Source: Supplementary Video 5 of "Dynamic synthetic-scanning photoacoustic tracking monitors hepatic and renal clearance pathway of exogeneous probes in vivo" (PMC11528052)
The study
The authors use photoacoustic tomography (laser light in, ultrasound out) to follow injected drugs and probes through the organs of living, anaesthetised mice, and compare healthy animals with animals whose liver or kidneys have been injured.

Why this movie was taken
It is the 3D, whole-trunk part of the work on mitoxantrone, a clinical drug that absorbs light and is imaged without an added label. Left: normal mouse. Right: mouse with acute liver injury induced by acetaminophen (APAP, 300 mg/kg, intraperitoneal; the methods give imaging 4 h after APAP). Mitoxantrone was given by tail vein (2 mg/kg). The views appear to be maximum projections of 3D data processed with the authors' synthetic-aperture method. Grey level is photoacoustic signal: brighter means more light absorption, from blood and tissue as well as from drug. Labels run from before injection to 180 min after; spacing of the frames between and the laser wavelength are not stated. Scale bar 5 mm.

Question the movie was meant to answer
Where does signal change in the trunk after mitoxantrone injection, and when, and does this differ between the normal and the APAP-treated mouse?

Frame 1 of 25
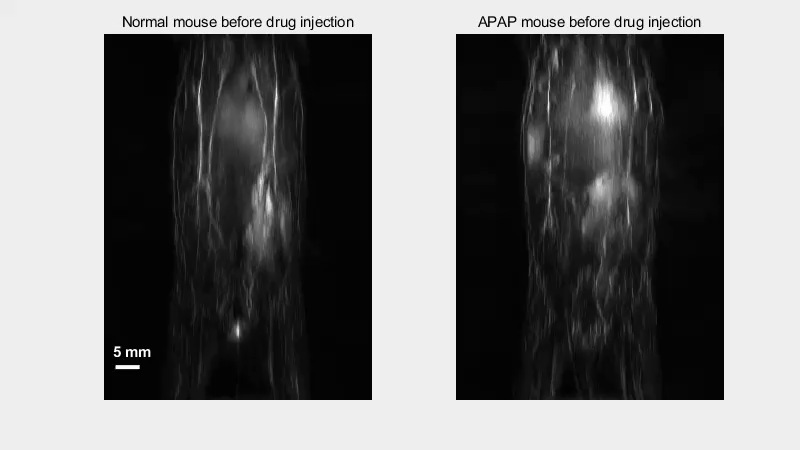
Each mouse's trunk is a clearance system waiting for its drug. Blood carries mitoxantrone to the liver, where hepatocytes are known to take it up from the sinusoids, metabolise part of it and export drug and metabolites into bile, which drains to the gut; the kidneys excrete a smaller share. APAP attacks the first step: hepatocytes convert it to the reactive metabolite NAPQI, which depletes glutathione, damages mitochondria and kills cells around the central veins, so uptake and bile export may falter.

No drug is present yet, so haemoglobin and other native absorbers, possibly including gut contents, must supply the signal. In the normal mouse, blood outlines paired lengthwise vessels, probably of the body wall. Between them lies a dim, diffuse upper-abdominal region, probably blood-rich liver, and a brighter, streaky patch lies lower on one flank, perhaps bowel.

The APAP mouse already has a much stronger upper-abdominal focus, plus patches at one flank and in mid-abdomen. Injured livers can become congested with blood, but anatomy, positioning or gut filling could also differ between two animals. This brightness therefore cannot be read as drug retention; each mouse must be judged against its own baseline.

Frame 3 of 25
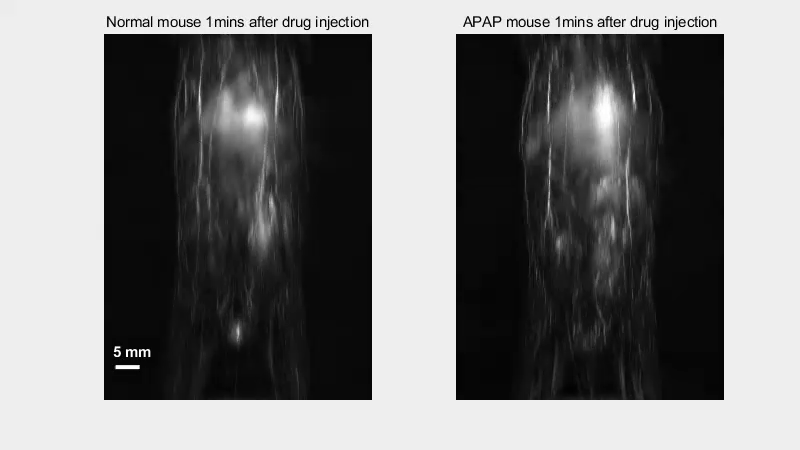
Within a minute of injection, mitoxantrone is reaching the liver and probably already entering it. In the normal mouse, the faint upper-abdominal region becomes a bright, two-part mass, while body-wall vessels do not brighten comparably. That favours concentration in the liver over a general rise in blood signal, although haemoglobin could mask a modest drug signal in those vessels. The liver receives a large share of cardiac output, and its fenestrated sinusoids bring plasma directly to hepatocytes. Drug still in sinusoids and drug bound inside cells cannot be separated here.

The APAP liver also gains signal: its pre-existing focus lengthens toward the tail and the surrounding tissue brightens. Delivery therefore persists after injury, but the near-saturated focus prevents a fair comparison of uptake.

Lower down, the normal flank patch dims, while the APAP mouse's patches fade or rearrange. Gut movement or a shift in posture is likelier than biliary delivery this early.

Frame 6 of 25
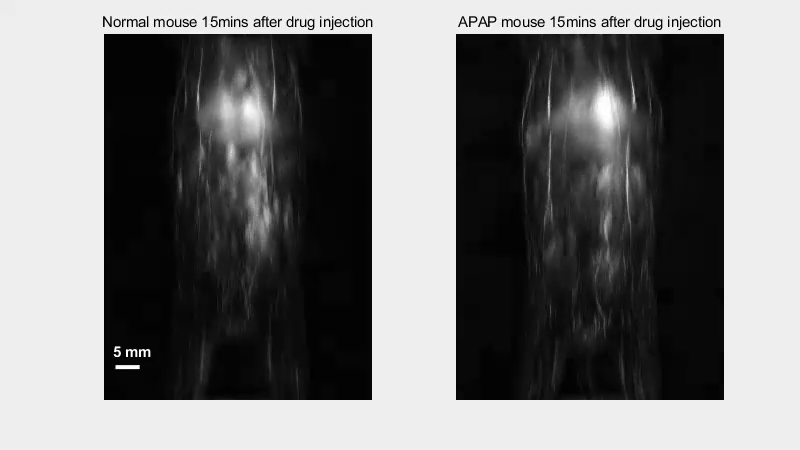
The normal liver is probably now passing mitoxantrone or its metabolites into bile and on to the small intestine while still holding drug itself. Its signal has spread across more of the organ since 1 min and stays strong. Just tailward of it, an elongated patch appears by 5 min, the patches have shifted by 10 min, and by 15 min they form a broken chain reaching the flank patch. In mice, other hepatobiliary dyes reach the duodenum within minutes, and peristalsis would keep moving the filled loops. Drug taken up from blood by the gut wall, or native gut contents shifting, could contribute.

The APAP liver keeps its bright focus, but its abdomen gains no comparable chain: patches there brighten, fade and rearrange without a lasting increase. That fits slowed biliary export, though gut motility and the baseline difference remain confounders.

In the normal mouse, a small spot near the tail base vanishes between 10 and 15 min; urine loss or a posture change could explain it.

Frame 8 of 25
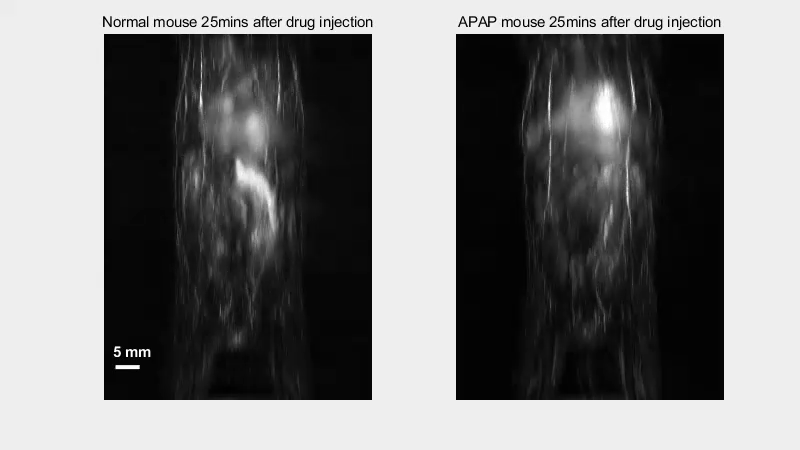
Bile is probably filling a loop of the normal mouse's small intestine, while the liver that feeds it dims. A short bright segment just tailward of the liver at 20 min becomes, by 25 min, a continuous curved tube, about 3-4 mm wide near the liver and 1-2 mm wide toward the flank, a calibre and position that suit duodenum or upper jejunum. Over the same interval the liver fades by about a quarter, one part by 20 min and the other by 25 min, and the body-wall vessels fade much less, so display rescaling is an unlikely cause. Export into bile exceeding uptake would predict this opposite change, but a single scan cannot exclude a shift in breathing or posture, and loop movement could have helped bring the tube into view. A patch on the opposite flank, clear by 20 min, could be another loop or a kidney; in mice mitoxantrone peaks in the kidneys within 5 min (PMC2222749), so so late an appearance suits bowel better unless posture changed.

The APAP liver keeps its bright focus, and its bowel patches only rearrange, with no filled tube. That fits impaired bile export, but slow gut transit or the bright baseline could also contribute.

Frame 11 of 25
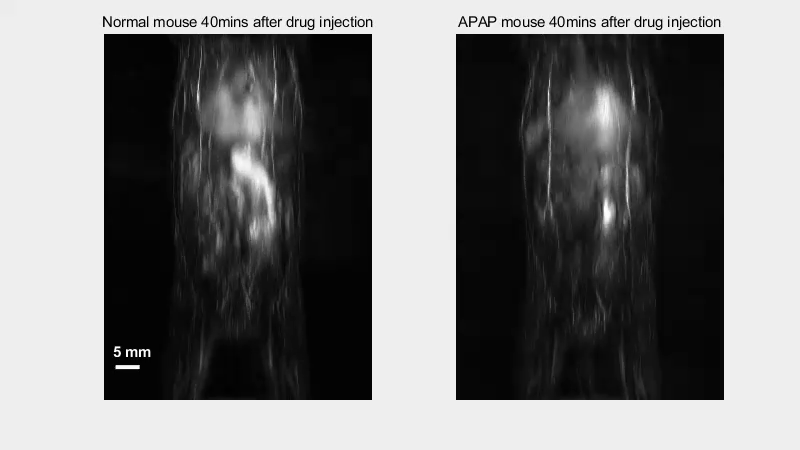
The normal liver still holds absorber while the adjoining gut loop stays filled, which suggests that uptake and biliary export are continuing together. The liver brightens again at 30 min and stays bright to 40 min, so the dip at 25 min was not lasting clearance and may have been a change in breathing or posture. The bowel tube keeps its curve and its end nearest the liver thickens. Such a fixed course suits the tethered duodenum better than freely moving jejunum, and the thickening probably reflects more bile arriving there, though local contraction or relaxation could also reshape it.

The APAP bowel now shows its strongest signal since injection: a flank streak intensifies at 35 min and a compact spot, about 2 mm wide, stands near its upper end at 40 min. This could be a small, late bolus of drug-bearing bile, implying slowed rather than abolished export. Native contents remain possible, because this mouse's bowel already held nearly as bright a patch before any drug. The liver focus persists, but it and the surrounding tissue both dim at 40 min, too briefly to call clearance.

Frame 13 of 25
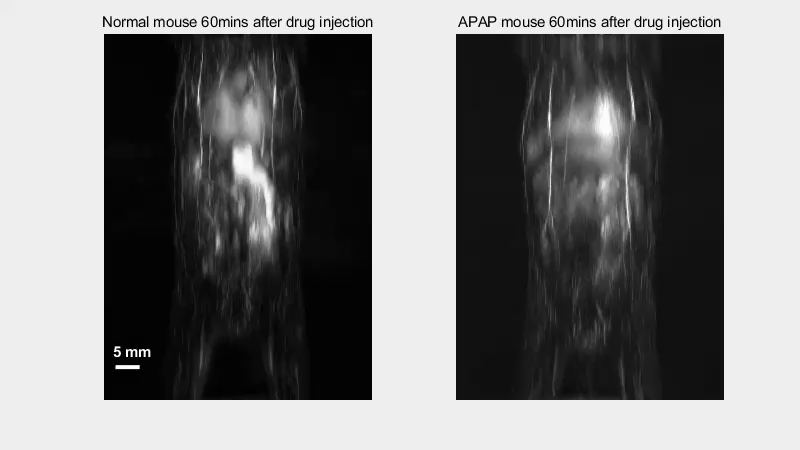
The normal liver is probably still secreting drug-bearing bile, and absorber is building up at the start of the bowel tube. That end becomes a compact, near-saturated block about 4-5 mm across by 60 min, its brightest area having grown by about a third since 40 min, while the downstream curve stays filled. Bile may be entering the duodenum faster than peristalsis clears it, though an overlapping gallbladder or a locally relaxed loop could look similar. The liver dims slightly by 60 min, as export exceeding uptake would predict, but the earlier dip reversed, so this is not yet proof of clearance.

The APAP liver keeps its bright focus, and the compact bowel spot fades by 50 min to a dimmer patch in about the same place. If it was a bolus, it mixed or moved on quickly; shifting gut contents seem at least as likely, which weakens the case for late bile delivery. By 60 min a broader mid-abdominal band brightens by more than the rising background, yet it ends only slightly above its pre-injection level, so it is weak evidence of drug. No sustained filled tube appears, consistent with impaired export.

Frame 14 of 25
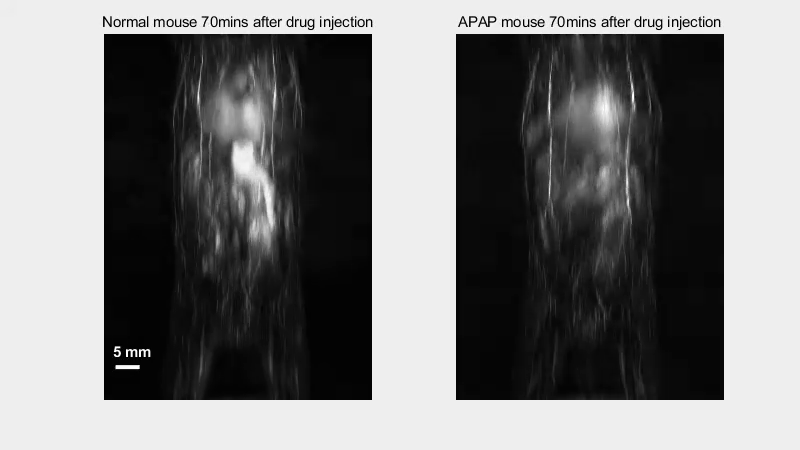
The normal mouse seems to be in a near-steady phase, with the liver still supplying drug-bearing bile about as fast as the bowel passes it on. From 60 to 70 min the compact block next to the liver stays near-saturated and about the same size, and the tube keeps its course to the flank, only smoothing where it leaves the block. Ten minutes without displacement suits a tethered duodenum, or an overlapping gallbladder, better than a bolus moving along free bowel. Saturation could hide further filling, and the liver barely changes, so the slight dimming at 60 min has not continued clearly.

The APAP liver loses signal by more than the falling background explains: tissue beside the focus dims by about an eighth, and the most intense part of the focus shrinks to about half its pre-injection area, while body-wall vessels barely dim. Weakly held drug washing back into blood could do this, as could less pooled blood or a different breathing position. The mouse still fills no comparable tube. Its mid-abdominal patches only change shape, and a thin streak about 8 mm long now lies along the lower flank, possibly a bowel loop or a vessel.

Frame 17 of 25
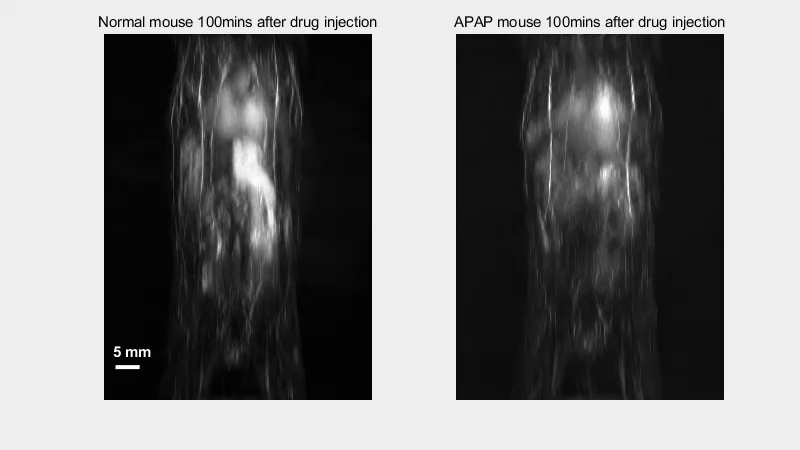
The normal liver probably keeps delivering drug-bearing bile, and the upper bowel tube is now distending along its length rather than only at its start. The compact block becomes notched by 80 min, then merges with the tube's shoulder by 90 min, leaving a broad, near-saturated segment about 6 mm wide that still tapers toward the flank at 100 min. A contracting and relaxing bowel wall would reshape its contents this way, so duodenum now seems likelier than a separate gallbladder, though overlapping loops remain possible. The liver shows no sustained dimming, so continued supply is plausible, but recent bile delivery cannot be separated from redistribution of bile already there. The opposite flank patch dims, then broadens by 100 min; kidney, bowel or posture could explain it.

The APAP liver stays dimmer than in the first half hour: tissue beside its focus has lost about three quarters of its early gain. With no filled bowel tube to receive it, that absorber may have been drug in sinusoidal blood or loosely bound, now moving to other tissues, though less congestion would look the same. A mid-abdominal spot sharpens at 100 min, but it lies where a bright patch lay before the drug and is no brighter, so native contents are at least as likely as late bile. The thin lower-flank streak persists.

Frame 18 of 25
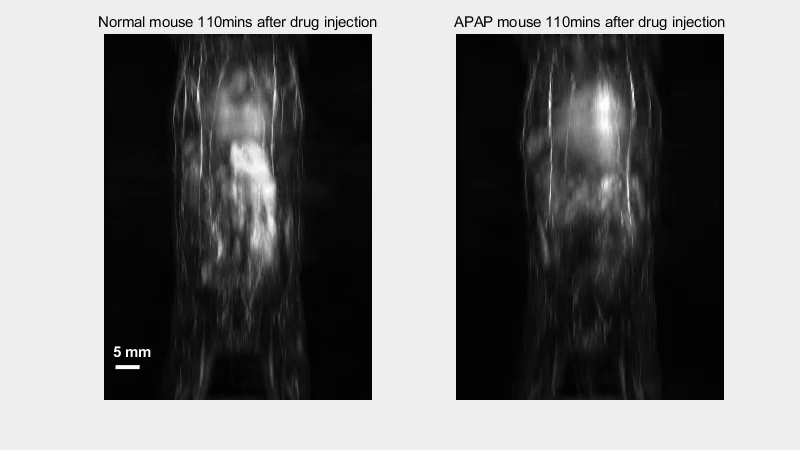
The normal bowel is probably now contracting and mixing its drug-bearing contents, or its loops are sliding over one another. Between 100 and 110 min the smooth tube breaks up: its end near the liver becomes mottled with a dimmer centre, its narrow flank limb gives way to broader patches, and new streaks extend tailward beside it. The bowel as a whole keeps its brightness, so the contents have been rearranged rather than visibly lost; a small posture change could contribute. This loss of shape weakens my earlier argument that a fixed course identified tethered duodenum. The liver dims and looks more even, as falling drug content would predict, but earlier dips reversed.

The APAP liver moves the other way: its focus lengthens tailward and surrounding tissue brightens while background falls, so background haze does not explain it. Congestion or a change in breathing could do this in ten minutes; newly retained drug is harder to argue so long after injection. Its mid-abdominal spot persists but softens, within a patchy band that still forms no filled tube, and the thin streak along the lower flank brightens.

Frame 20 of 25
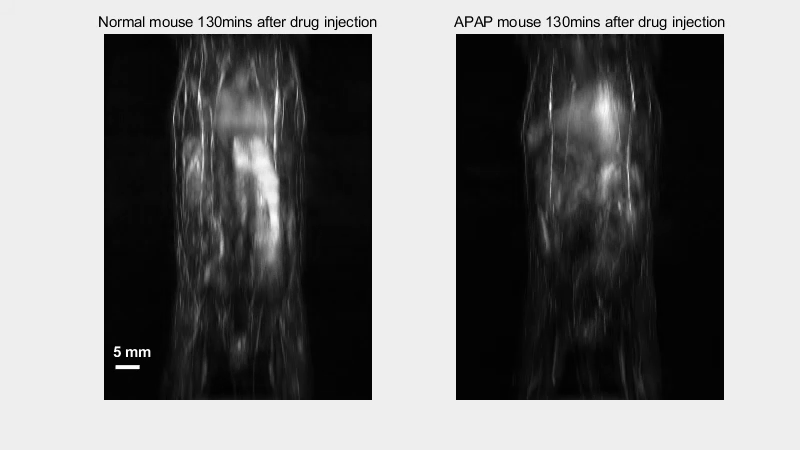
The normal bowel has regained a filled, continuous lumen, so the breakup at 110 min was probably a reversible contraction, overlap or posture change. It stays mottled at 120 min, but by 130 min a smooth, near-saturated tube again runs from beside the liver to the flank, while the streaks next to it fade. Relaxation with refilling could restore the tube. The body wall changes too: its vessels have brightened by about a quarter over their level of the first 100 min, and flank and hind-limb tissue brightens with them. More blood in skin and muscle, for example as anaesthesia or warmth dilates vessels, could do this, as could posture or light delivery. The same caveat applies to the brighter opposite flank patch (kidney or bowel) and to a small spot near the tail base, possibly urine in the bladder. The liver does not share this brightening and is modestly dimmer, which strengthens the case for falling drug content.

The APAP liver loses the brightening seen at 110 min, which now looks transient rather than progressive retention, though its focus persists. Its mid-abdominal spot broadens but is no brighter than the patch that lay there before the drug, so its persistence is not evidence of late bile.

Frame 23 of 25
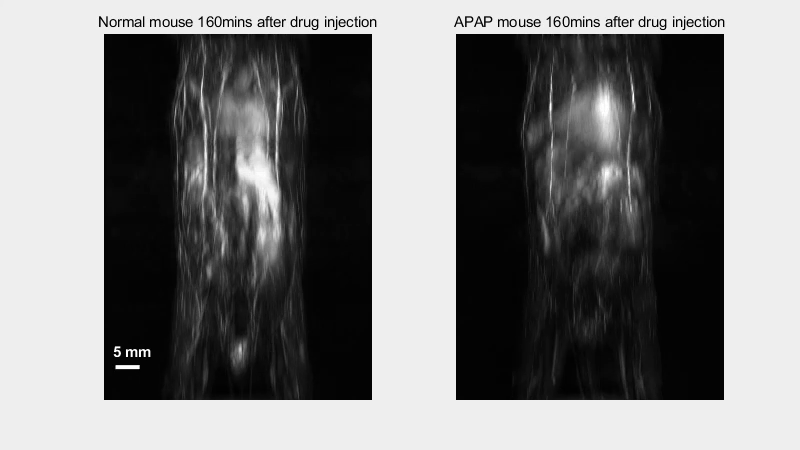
The normal mouse's pelvic spot near the tail base brightens by 140 min, lengthens to several millimetres and persists through 160 min. Drug-bearing urine collecting in the bladder would do this, and mitoxantrone is known to colour urine; in mice the kidneys hold even more of the drug than the liver soon after injection (PMC2222749). But the spot is no brighter than the one seen there before any drug, and flank, hind-limb and body-wall signal has risen with it, so native urine, rectal contents or a general change in blood or light delivery remain possible. The APAP mouse shows no comparable gain.

The normal bowel stays strongly filled near the liver, while its flank limb breaks into a broader fan of streaks from 140 min, probably through segmental contraction or overlapping loops. By 160 min the upper tube, the opposite flank patch and the pelvic spot all sit further tailward, so diaphragm or posture movement probably explains part of the reshaping. The liver shows no further sustained dimming.

The APAP liver focus persists. Its mid-abdominal spot fluctuates, briefly slightly brighter at 160 min than the patch in the same place before injection, too small a difference to show bile delivery. The thin lower-flank streak remains, still without a continuous filled tube.

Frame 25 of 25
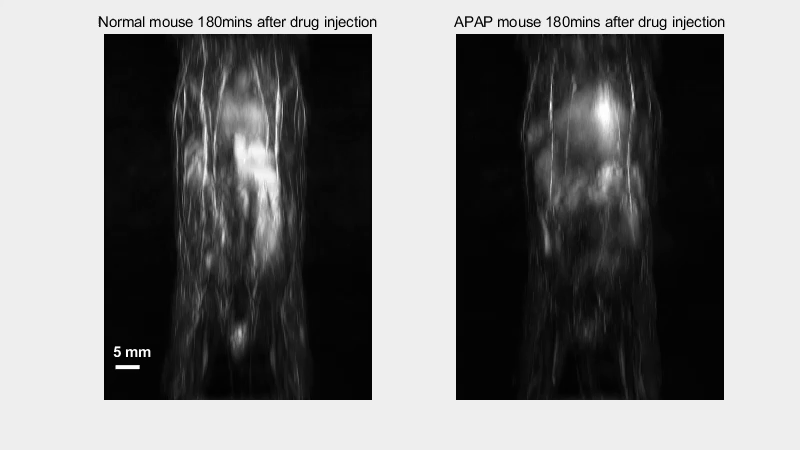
At three hours the normal liver has probably passed much absorber into the bowel while keeping a share. Its brightest signal is now the upper intestine, with the liver dimmer than in the first half hour but still about one and a half times its pre-injection level, part of which may be the general brightening of the trunk. Retention fits mitoxantrone's known tight tissue binding, though blood contributes too. From 160 to 180 min the bowel near the liver changes from a smooth shoulder to a notched, near-saturated block, as contraction or folded loops could produce. The bowel, opposite flank patch and pelvic spot also sit further headward, so posture or breathing probably explains part of this. The pelvic spot persists without growing, which suits urine held in the bladder but does not show continuing renal output.

The APAP liver focus remains that mouse's brightest region, yet it is no brighter than before the drug, and the tissue beside it has kept only a small part of its early gain. This view therefore shows no lasting liver retention. The mid-abdominal spot softens into a patchy band and the thin lower-flank streak remains, but no comparable filled tube ever formed, consistent with impaired biliary export. One mouse per condition cannot separate injury from differences in anatomy or gut motility.

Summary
The liver takes mitoxantrone from blood, and hepatocytes are known to export drug and metabolites into bile, which drains to the duodenum. The kidneys also matter: 5 min after a similar dose, mouse kidneys held 36% of the drug and the liver 25% (PMC2222749). In the normal mouse, the liver brightened to nearly twice its baseline within 1 min of injection. Bowel patches appeared beside it from 5 min, and a continuous tube, probably duodenum or upper jejunum, was filled by 25 min. Its end nearest the liver swelled into a near-saturated block by 60-70 min. The bowel then widened, broke up at 110 min and refilled by 130 min, probably through contraction and relaxation with some posture change. The liver dimmed only modestly, so it probably kept some drug. From about 120-130 min its body wall and hind limbs brightened too, as did a pelvic spot, possibly bladder.

The APAP liver gained some signal at 1 min, but its bright focus preceded the drug. It dimmed from about 40 min, and by 70-100 min the tissue beside the focus had lost about three quarters of its gain. Its bowel showed a brief spot at 40 min and a thin, lasting lower-flank streak from 70 min, but never a comparable tube, as expected if injured hepatocytes export less into bile.

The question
The movie answers this partly. In the normal mouse, signal rises first in the liver (1 min, frame 3), then in upper bowel (5-25 min, through frame 8), where it builds by 60-70 min (frames 13-14) and remains to 180 min (frame 25). A late pelvic gain (frames 20-25) may be renal output, but it only regains the brightness of the spot seen there before injection and comes with a general rise in body-wall signal. The APAP mouse differs most clearly in bowel: it has no sustained filled tube in any frame. Its mid-abdominal spot is not clear evidence of bile, because a patch of similar brightness lay there before the drug. A commentary on the study reports prolonged drug accumulation in injured liver (PMC11862125), but this view does not show it: the APAP liver returns most of the way to baseline, while the normal liver stays well above its own. One mouse per condition, unequal baselines, near-saturation, unstated wavelength and possible display scaling prevent attributing the difference firmly to injury.

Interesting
1. The APAP liver has an intense focus before mitoxantrone arrives. The same APAP dose causes haemorrhage in mouse liver within 2-4 h (PMC2410261), which could concentrate haemoglobin, but that damage surrounds central veins throughout the liver, so one compact focus may instead reflect anatomy or position. Confidence is low. Imaging the same mice before and after APAP at several wavelengths, followed by histology, would test this.

2. The APAP liver dims between about 40 and 90 min although no bowel tube fills. Its early gain may have been drug in sinusoidal blood, or loosely bound, that left for kidneys and other tissues rather than for bile. Confidence is moderate in the dimming and low in the cause, since falling congestion or breathing could do the same. Measuring drug in blood, liver, bile and kidney at 5 and 90 min in both groups would decide.

3. The normal pelvic spot is bright before injection, gone at 15 min, faint at 25 and 100 min, and back from 130 min. Voiding followed by bladder refilling could do this, but rectal contents and posture could too, and its late brightness does not exceed the drug-free level. Confidence is low that it reports drug. Spectral imaging, bladder catheterisation and mitoxantrone assays in urine would decide.

